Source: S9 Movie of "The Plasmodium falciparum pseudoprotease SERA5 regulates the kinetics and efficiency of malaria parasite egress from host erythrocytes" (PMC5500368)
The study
The authors delete the SERA5 gene in blood-stage malaria parasites growing in human red blood cells, and test what the protein does when daughter merozoites leave the host cell (egress).

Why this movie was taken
It belongs to a complementation test. The parasites are mature schizonts of line 2F8_ΔSERA5:SERA5wt, a SERA5-null clone transfected with an episome (plasmid) encoding epitope-tagged wild-type SERA5 and cytoplasmic mCherry. Red is mCherry and marks parasites carrying the episome; episomes segregate unevenly, so schizonts with little or no red serve as internal comparison. Grey is DIC, overlaid with the red in one panel. Schizonts were held just before egress with the reversible PKG inhibitor compound 2, which was then washed out; imaging of this line began 4.5 min after washing. Live at 37°C, 100x objective, one image every 5 s according to the methods, for 20–30 min. No clock or scale bar is visible in the frames supplied.

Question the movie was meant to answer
Do mCherry-positive and mCherry-negative schizonts in the same field differ in when and how they rupture, and in how their merozoites disperse?

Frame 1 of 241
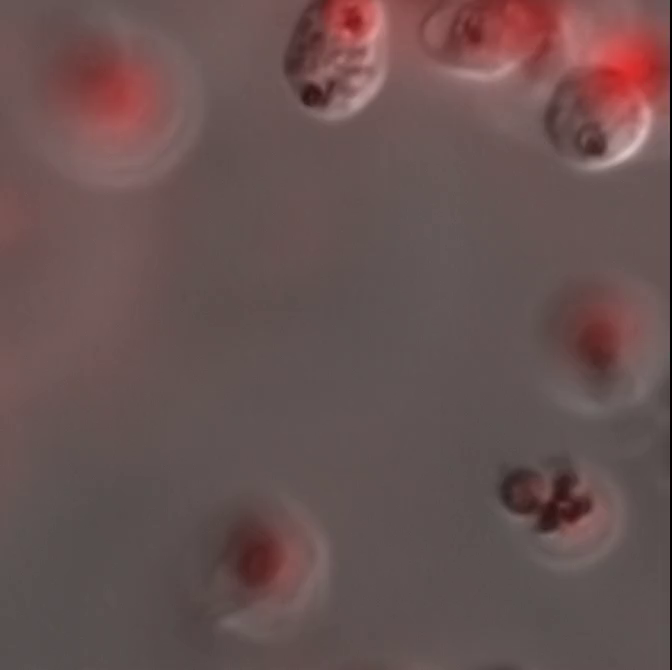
Each mature schizont is a red cell packed with merozoites that lie inside a parasitophorous vacuole, so two membranes must be broken for them to escape. In earlier work, the kinase PKG triggers discharge of the protease SUB1 into the vacuole, where it cleaves merozoite surface proteins and SERA proteins, including the abundant SERA5. The vacuole membrane then breaks down, followed by the red cell membrane and its spectrin skeleton, and the merozoites scatter. Compound 2 holds parasites just before this cascade, and its removal starts them nearly together. The test is whether parasites carrying the SERA5 episome, reported by mCherry, rupture and disperse differently from null neighbours.

About 4.5 min after washout, most cells in view still appear intact. In the sharpest schizonts, a smooth red cell outline encloses mottled contents, probably packed merozoites, beside dark haemozoin, the crystalline waste of haemoglobin digestion. mCherry varies widely, as uneven plasmid inheritance predicts, but several bright parasites lie out of focus and their glow spills over paler neighbours, so not every schizont can be scored yet. One small cluster of dark rounded bodies against a pale, faintly labelled cell has no clear identity; it could be merozoites already released, but no rupture has been seen.

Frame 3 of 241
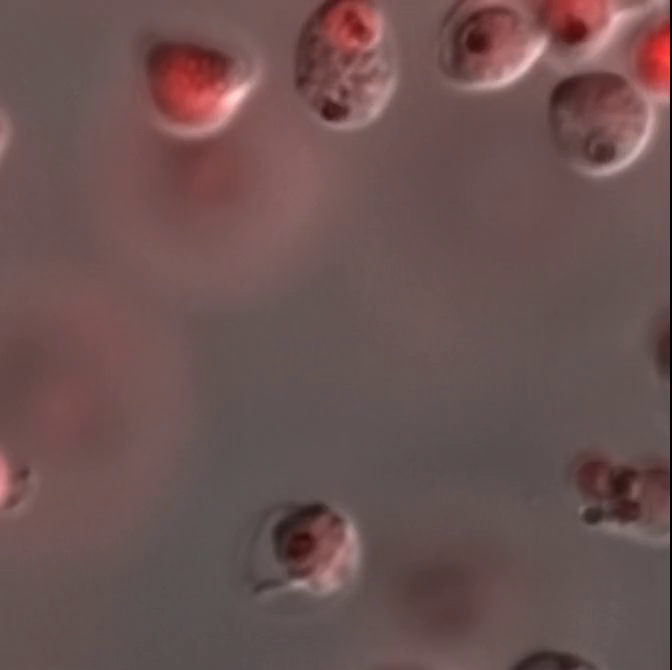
No schizont visibly ruptures in these 10 s, so the egress cascade, if it has restarted after washout, has not yet breached a host membrane here. The cells are still drifting and settling, which changes their position and focus but is not a sign of egress.

Settling does make genotypes easier to read. One strongly mCherry-positive schizont is now sharp and compact, while the round schizont that seemed bright at one edge proves only faintly labelled once its neighbour moves away. In the oval cell, mCherry stays confined to a rounded body at one end and travels with the mottled, pale remainder, which has its own haemozoin. This is probably a red cell infected by two parasites, only one with a high episome load, although a closely attached neighbour remains possible.

The dark cluster drifts together with its pale cell rather than scattering, so its bodies appear stuck together; whether they are merozoites from an earlier rupture is still unclear.

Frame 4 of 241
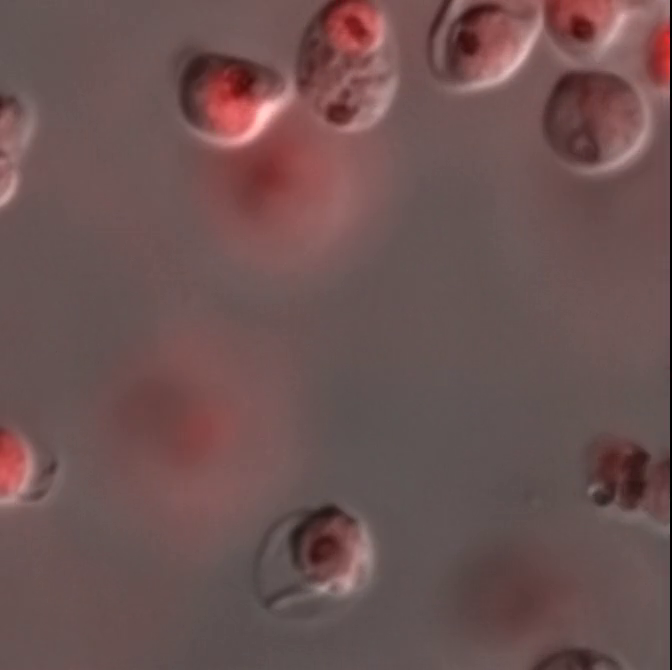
No schizont visibly ruptures in these 5 s, so any restarted egress cascade is still hidden behind intact host membranes. The diffuse mCherry patches are schizonts still sinking toward the coverslip: they tighten and strengthen as they drift, whereas fluorescent protein leaking from a lysed parasite should spread and fade.

Settling also shows how the parasites sit in their hosts. In the strongly mCherry-positive schizont, the signal now proves confined to part of the cell, next to haemozoin, so my earlier "compact" described a cell not yet fully in focus. In the lone weakly labelled cell, a thin, smooth membrane encloses a compact parasite and a large clear space crossed by a strand or fold. That clear space suggests a red cell with little haemoglobin left, perhaps consumed or leaked, but it was already present faintly, so it is not a new egress step. The dark cluster turns without scattering, so its bodies still hold together.

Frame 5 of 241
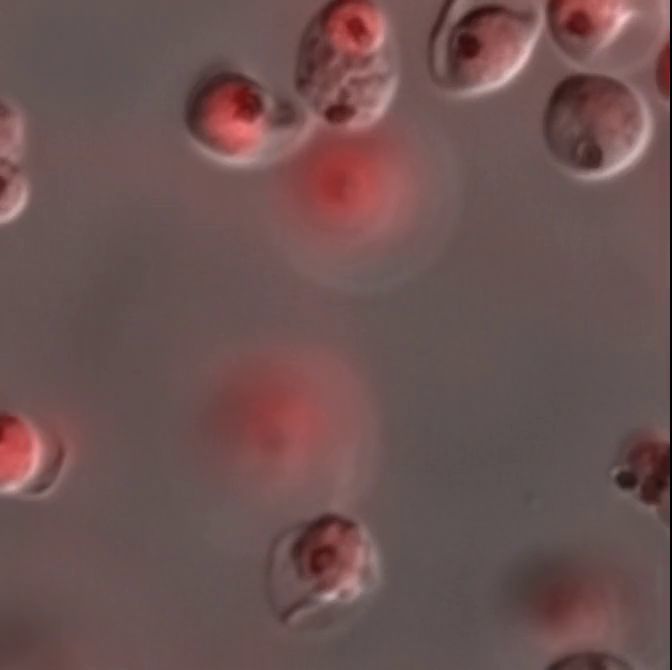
No schizont visibly ruptures in these 5 s, so any restarted egress cascade remains hidden. Rolling and settling do show more of how the parasites sit in their hosts. The strongly mCherry-positive schizont has turned to reveal a rounded parasite pressed to one side of its red cell, with a paler lobe of host cell beside it. In the mCherry-positive schizont at the upper edge, a thin envelope with clear space now lies beside the parasite. This is probably its red cell turning into view, although swelling or an overlapping neighbour cannot be excluded from one frame.

The weakly labelled lone cell has similar clear space and keeps its strand or fold while it drifts. Such space therefore occurs at both high and low mCherry, and cannot be read as an effect of losing SERA5. The diffuse parasites keep strengthening as they sink, again arguing against lysis, and the dark cluster drifts to the field edge still held together.

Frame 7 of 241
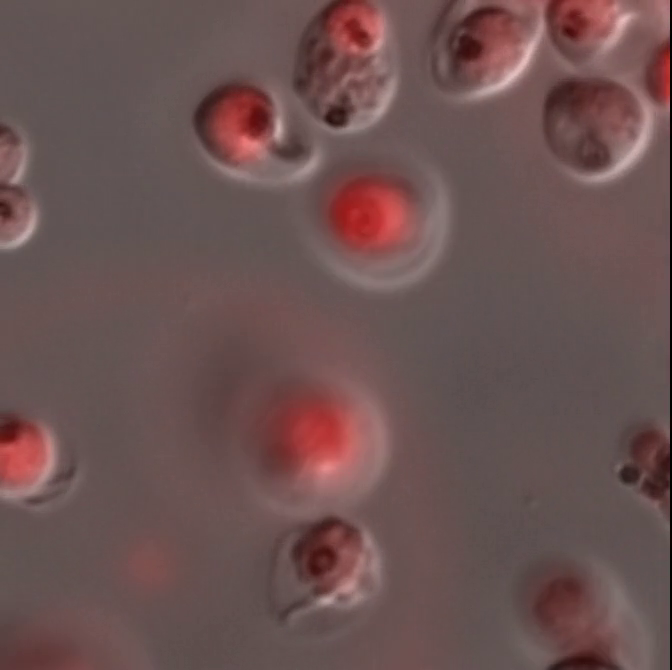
No host cell ruptures in these 10 s, so the schizonts are still before visible egress or in its hidden early steps. The clearest newcomer, settling out of the medium, now shows a compact, strongly mCherry-positive parasite with a ring-like centre, probably around haemozoin, inside a wider host outline. A second mCherry-positive schizont is also sharpening. Because mCherry sits in parasite cytoplasm, its confinement shows that the parasites are intact but cannot show whether the vacuole membrane around them has begun to fail.

The clear space beside the upper-edge schizont has narrowed again, which favours a rolling red cell over progressive swelling. The strongly positive schizont with the side lobe has also turned, showing a dark, curved part of that lobe, perhaps a fold of host membrane. The settled, weakly labelled cell keeps its strand unchanged. The dark cluster stays at the field edge, still clumped.

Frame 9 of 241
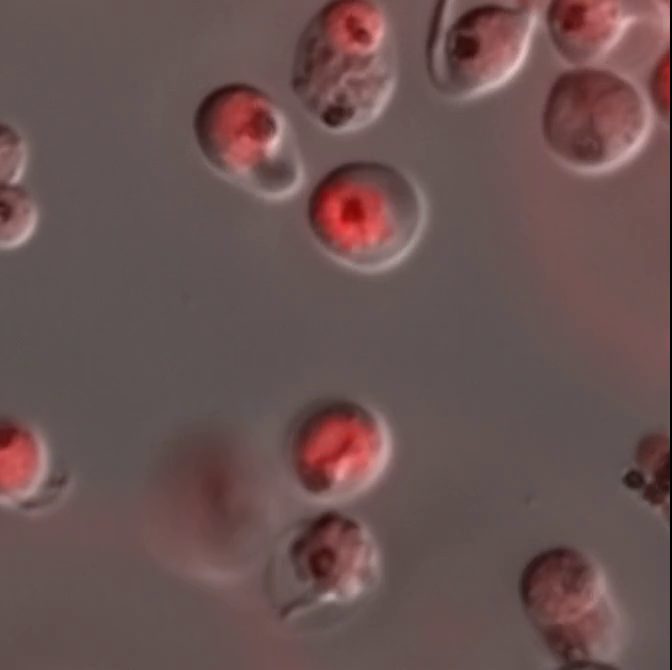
No host cell ruptures in these 10 s, but two episome-carrying schizonts have settled enough to show their internal organisation. In the newcomer, mCherry now forms a scalloped rosette around a dark centre, as expected if daughter merozoites are packed around haemozoin in a residual body. This supports the earlier haemozoin reading. The rosette sits to one side of its red cell, leaving a smooth, mCherry-free lobe of host cytoplasm. Its outline looks tighter than before mainly because it is now in focus, so this is not evidence of shrinkage. The second positive schizont shows a dark cleft through its label, perhaps a gap between groups of merozoites.

In the schizont with the side lobe, the lobe is shorter and blunter, and its dark curve has softened. That weakens my suggestion of a fixed membrane fold. The cell is probably still rolling, although early rounding of the host cell is possible. The upper-edge cell's clear space has reopened, again suggesting rotation rather than swelling.

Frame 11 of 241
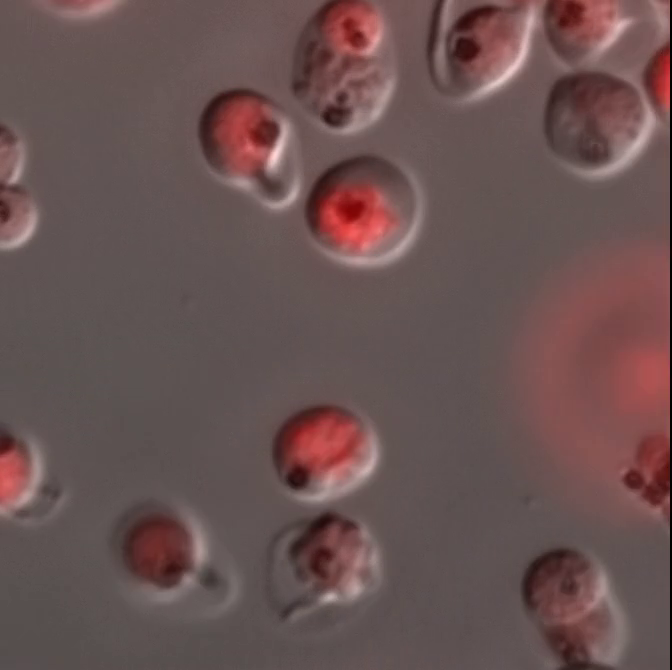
No host cell ruptures in these 10 s. The diffuse cell beside the weakly labelled lone schizont has settled, resolving into an intact parasite with compact mCherry and haemozoin, which confirms that its blur was not lysis. A thin host envelope extends to one side, with a small dark body where it meets the parasite. Several schizonts with different mCherry levels now show this arrangement, so it probably reflects folded or haemoglobin-poor host cell rather than loss of SERA5. The broad halo tightening near the dark cluster is probably another positive parasite sinking; its glow reddens the cluster and must not be read as mCherry there.

In the side-lobed schizont, the dark curve and bright crease have returned as the lobe narrows, favouring rolling of a folded host cell over the early rounding I suggested. The second positive schizont has also rolled, bringing haemozoin to its edge. The round, faintly labelled schizont is paler as the halo moves away, so part of its apparent label was borrowed light, making it a better low-mCherry comparison.

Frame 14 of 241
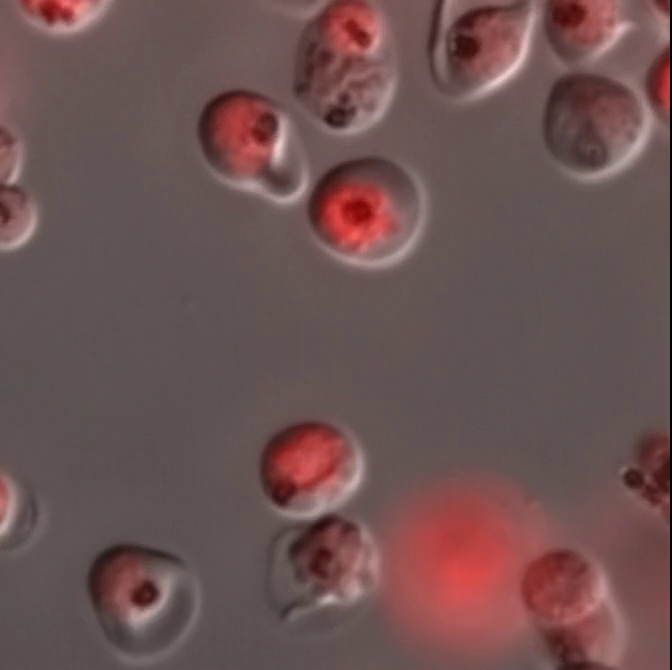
No host cell ruptures in these 15 s, so there is still no egress timing to compare between genotypes. The biggest change is in the recently settled parasite with the thin side envelope. Within about 5 s its narrow extension gives way to a broad, smooth, mCherry-free lobe, while haemozoin shifts across the parasite. Drift and internal reorientation together suggest that a flattened or cupped red cell has rolled face-on. Rapid host rounding is still possible, but mCherry stays compact, so the parasite itself has not lysed.

The large halo belongs to a strongly positive parasite that keeps tightening as it drifts and sinks. It now lies beside the paired cells, and the upper one's apparent gain in mCherry is mostly borrowed light, not new expression. Another positive schizont enters at the upper edge with lumpy label, consistent with segmented merozoites. The dark cluster stays clumped; its label remains uncertain because a second diffuse glow lies nearby.

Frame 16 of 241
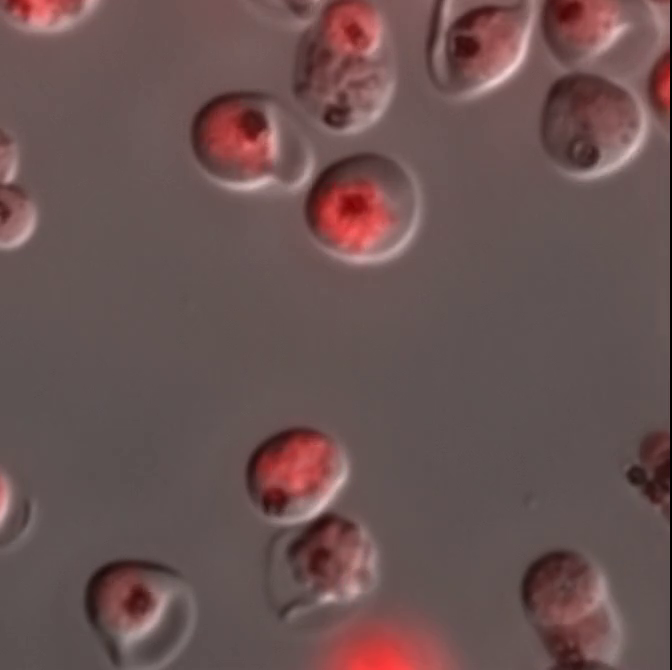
No host cell ruptures in these 10 s, so egress still cannot be compared between genotypes. The strongly positive parasite keeps tightening as it sinks and drifts out of view, and the upper paired cell pales as it leaves. That confirms the borrowed light and makes this cell a better low-mCherry comparison.

In the upper-right schizont, a pointed projection now borders a broad, clear, thin-walled lobe. This is probably flattened host cell turning face-on, though an overlapping empty red cell or early host rounding could look similar. The recently settled schizont's smooth lobe has regained a narrow fold and corner, which favours rolling over one-way rounding there. The first side-lobed schizont has lost its bright crease again, consistent with the same rocking.

The second positive schizont now shows granular mCherry instead of one dark cleft, fitting packed merozoites seen from another angle. The dark cluster remains clumped and reddish after the nearby glow fades, so some label may belong to it or its attached cell.

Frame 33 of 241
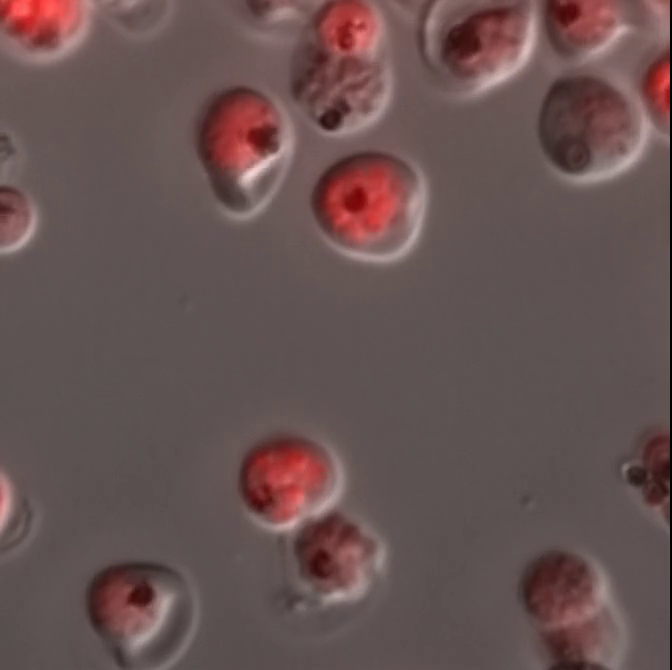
The first host cell to break down does so within the last 5 s, and it looks like lysis of the parasite as well as its host. At the field edge opposite the dark cluster, the upper of two small, weakly labelled cells is intact, then suddenly a faint grey remnant. About 70% of its mCherry vanishes in that single step while its touching neighbour stays put and keeps its own. Merozoites should carry their label with them, and none is seen leaving, so the cytoplasm has probably spilled rather than been released as daughters. The cell is cut off by the edge, so escape out of view remains possible.

The weakly labelled schizont touching the second positive one is also changing: its knobbly parasite stays compact while the clear host lobe fades to a faint arc and its strand becomes a beaded remnant. Host-membrane thinning or permeabilisation would fit, as would tilting out of focus.

The strongly mCherry-positive schizonts remain intact. The side-lobed cell swings its lobe and haemozoin round together, supporting rolling, while the rosette cell keeps its central haemozoin as its host gains a crease and corner. Two uncertain low-label changes do not yet establish a genotype difference.

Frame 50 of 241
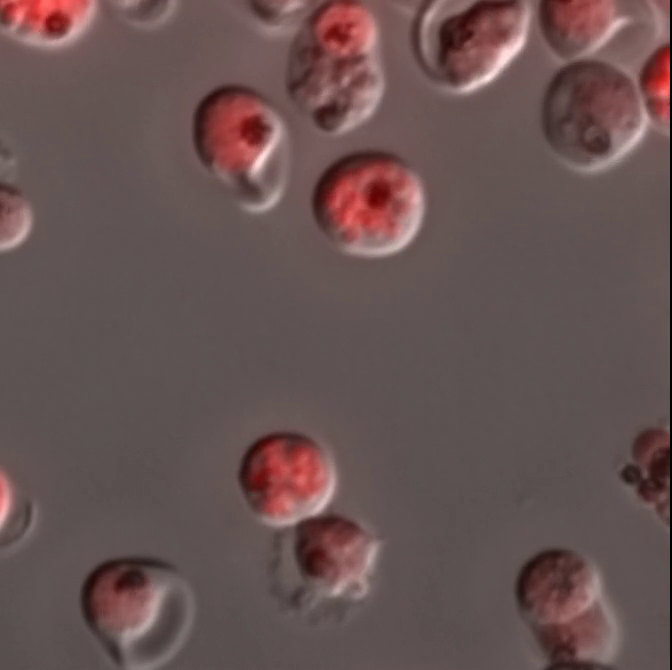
At least one strongly mCherry-positive schizont now appears to be entering egress. In the rosette cell, the packed merozoites loosen over about 85 s into separate granules around haemozoin that spread into the once-clear host lobe, while the host loses its corner and rounds up. This gradual change fits breakdown of the vacuole membrane, which would free merozoites into a still-closed red cell, although rolling could contribute. The second positive schizont also rounds and shows discrete mCherry clumps filling it, but it has rolled before, so it is less certain.

The weakly labelled schizont attached to it has lost its smooth host arc and keeps only ragged strands. That favours membrane collapse over the tilting I allowed earlier. Its parasite stays compact and becomes smoother, so no merozoites scatter. A brief blurred mCherry patch beside it cannot be assigned to this cell.

With no dispersal seen in either class, egress cannot yet be compared.

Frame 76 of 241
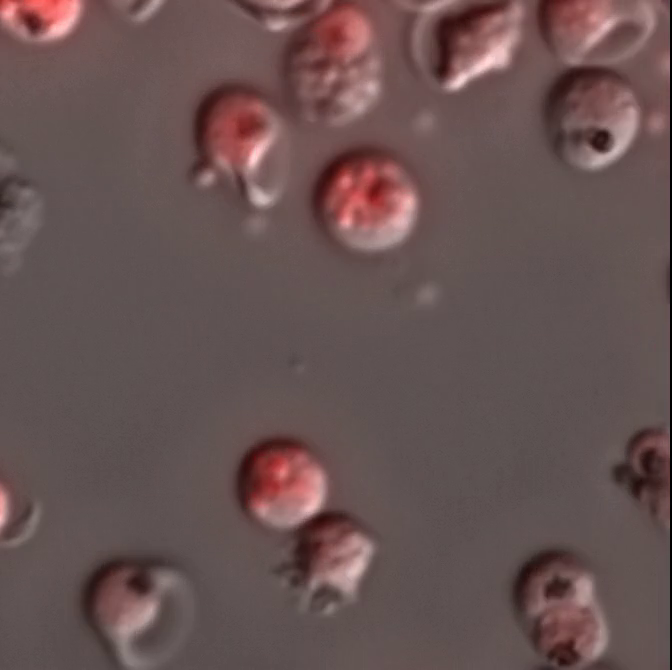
The first egress of a strongly mCherry-positive schizont occurs at the edge, beside the round, faintly labelled schizont. Within a single 5 s step, about 10 s into the interval, the bright cell gives way to separate merozoite-sized bodies that keep strong mCherry. Over the next 15 s some move away and others leave view. Such abrupt loss fits host-membrane rupture and merozoite dispersal, though most of the cell lies outside the field. It also shows that a strong label does not guarantee late rupture.

The remaining small, weakly labelled cell at the opposite edge fails differently. Just over a minute into the interval it loses about three quarters of its mCherry in one 5 s step, and nearly all within 15 s, leaving a collapsed grey envelope around dark fragments. No labelled merozoites or cluster remain, so this is probably lysis of parasite and host together, like its upper neighbour, and not a failure of merozoites to separate. These two cells should not be scored as low-label egress. The tattered, weakly labelled schizont keeps its parasite clumped and now angular.

The rosette and second positive schizonts remain round and closed, so loosened merozoites can persist inside for minutes. Single merozoite-like bodies later drift past, origin unknown. The round, faintly labelled schizont looks smaller with dense haemozoin only as the whole field shifts focus, so host rounding is unproven.

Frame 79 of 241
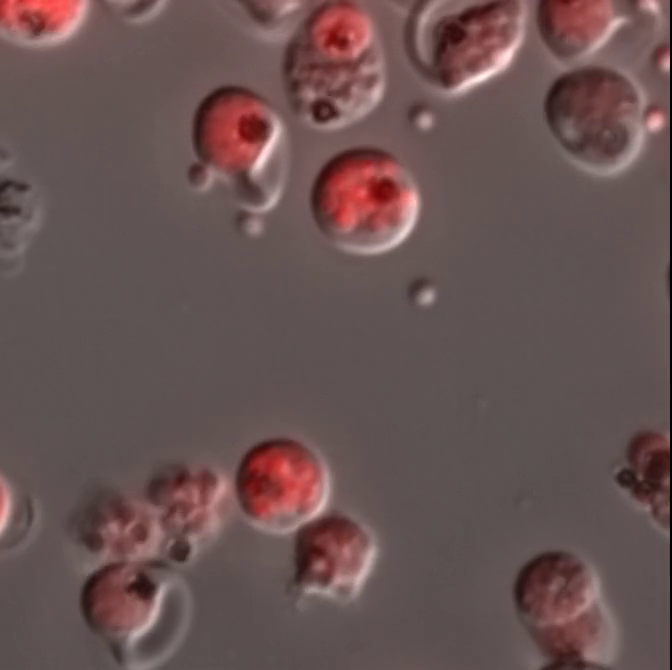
Merozoites from a schizont, or two, that ruptured out of view have stayed clumped after leaving the host. Two knobbly groups drift in from the edge and pass close over the lone, weakly labelled schizont within about 10 s, still moving fast, with a dark body, probably haemozoin, next to one. No smooth host membrane encloses them, so they are probably held together by adhesion or membrane remnants. Their mCherry is moderate, though glow from one another may add to it. If it is their own, poor dispersal is not confined to unlabelled parasites.

Restored focus removes the apparent shrinkage of the round, faintly labelled schizont, so it was not host rounding. In the oval cell, a mottled pale parasite and a compact mCherry-positive one each have haemozoin, strengthening the double-infection reading. The collapsed envelope at the opposite edge still surrounds dark fragments and has no label. The rosette and second positive schizonts remain closed, and the tattered one remains compact.

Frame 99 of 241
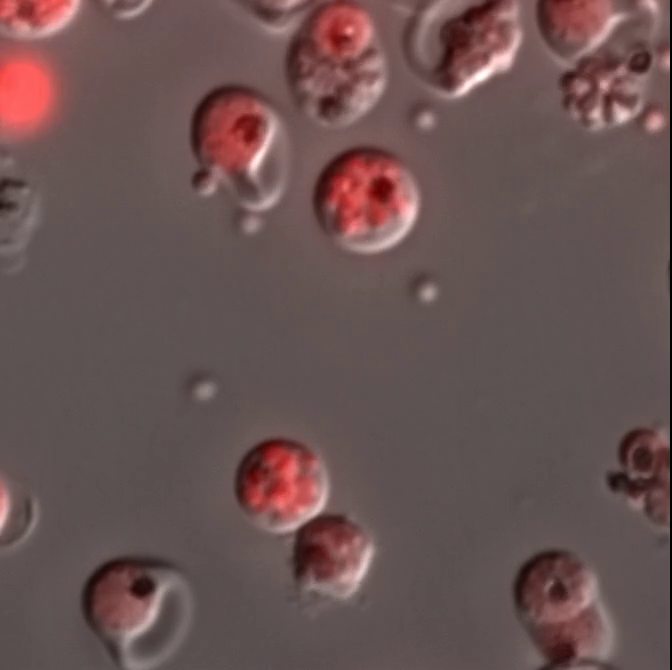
The round, faintly labelled schizont, our best low-mCherry comparison with about a quarter of the label of the brightest cells, completes the first rupture seen in full view, and its merozoites fail to scatter. About 35 s into the interval, one 5 s step turns the closed cell into a thin, nearly empty circular outline, probably its red cell ghost, with the merozoites already expelled to one side as a cluster and one pale body left inside. The ghost crumples in the next 5 s and is gone by 10 s. The daughters then remain a rosette beside dark haemozoin for about a minute. There was no long rounded phase with separated merozoites beforehand, so the two barriers probably opened close together. The weak step here is separation, perhaps because surface adhesion or uncleared membrane tethers the daughters. This fits impaired dispersal without the episome, but it is one cell with low, not clearly absent, label.

The rosette and second positive schizonts stay closed as their mCherry granules grow more distinct, favouring merozoites freed inside an intact host membrane. The oval cell's pale parasite also becomes more granular. The two knobbly groups soon drift out of view. The bright halo is probably another positive parasite out of focus.

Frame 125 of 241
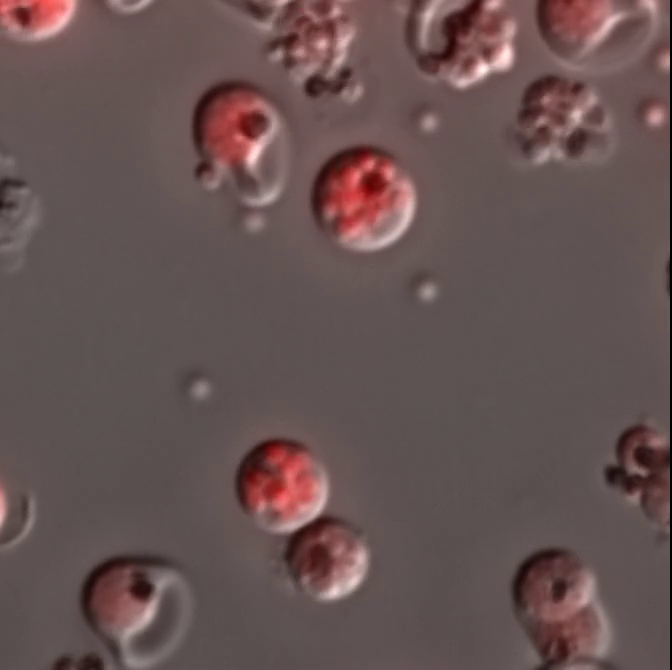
The oval, doubly infected cell ruptures, and its merozoites stay clumped. It is closed and oval until about 5 s before the burst, when it rounds; in the next 5 s its shared outline gives way to a knobbly, weakly mCherry-labelled cluster with dark bodies, probably haemozoin, beside it. The compact mCherry-positive body vanishes in the same step. About two fifths of the mCherry in and around the cell goes with it and does not return, so that parasite probably lysed, perhaps because it was too immature to survive host rupture, although rapid escape from view is possible. This mixed cell is therefore a poor test of genotype.

Within about 10 s of that burst, the tattered, weakly labelled schizont snaps from angular to smooth and round, with merozoites becoming visible inside. In earlier work, such rounding comes shortly before the membranes break (PMC11731718). A membrane must still enclose them, despite the ragged strands outside. The angular upper-edge schizont also turns granular and knobbly, as if its merozoites are loosening.

The earlier released rosette bends and spreads, then draws together again, so its daughters are flexibly tethered. Both strongly positive round schizonts remain closed more than six minutes after loosening was noted, hinting that low-label parasites may rupture sooner, though the numbers are small.

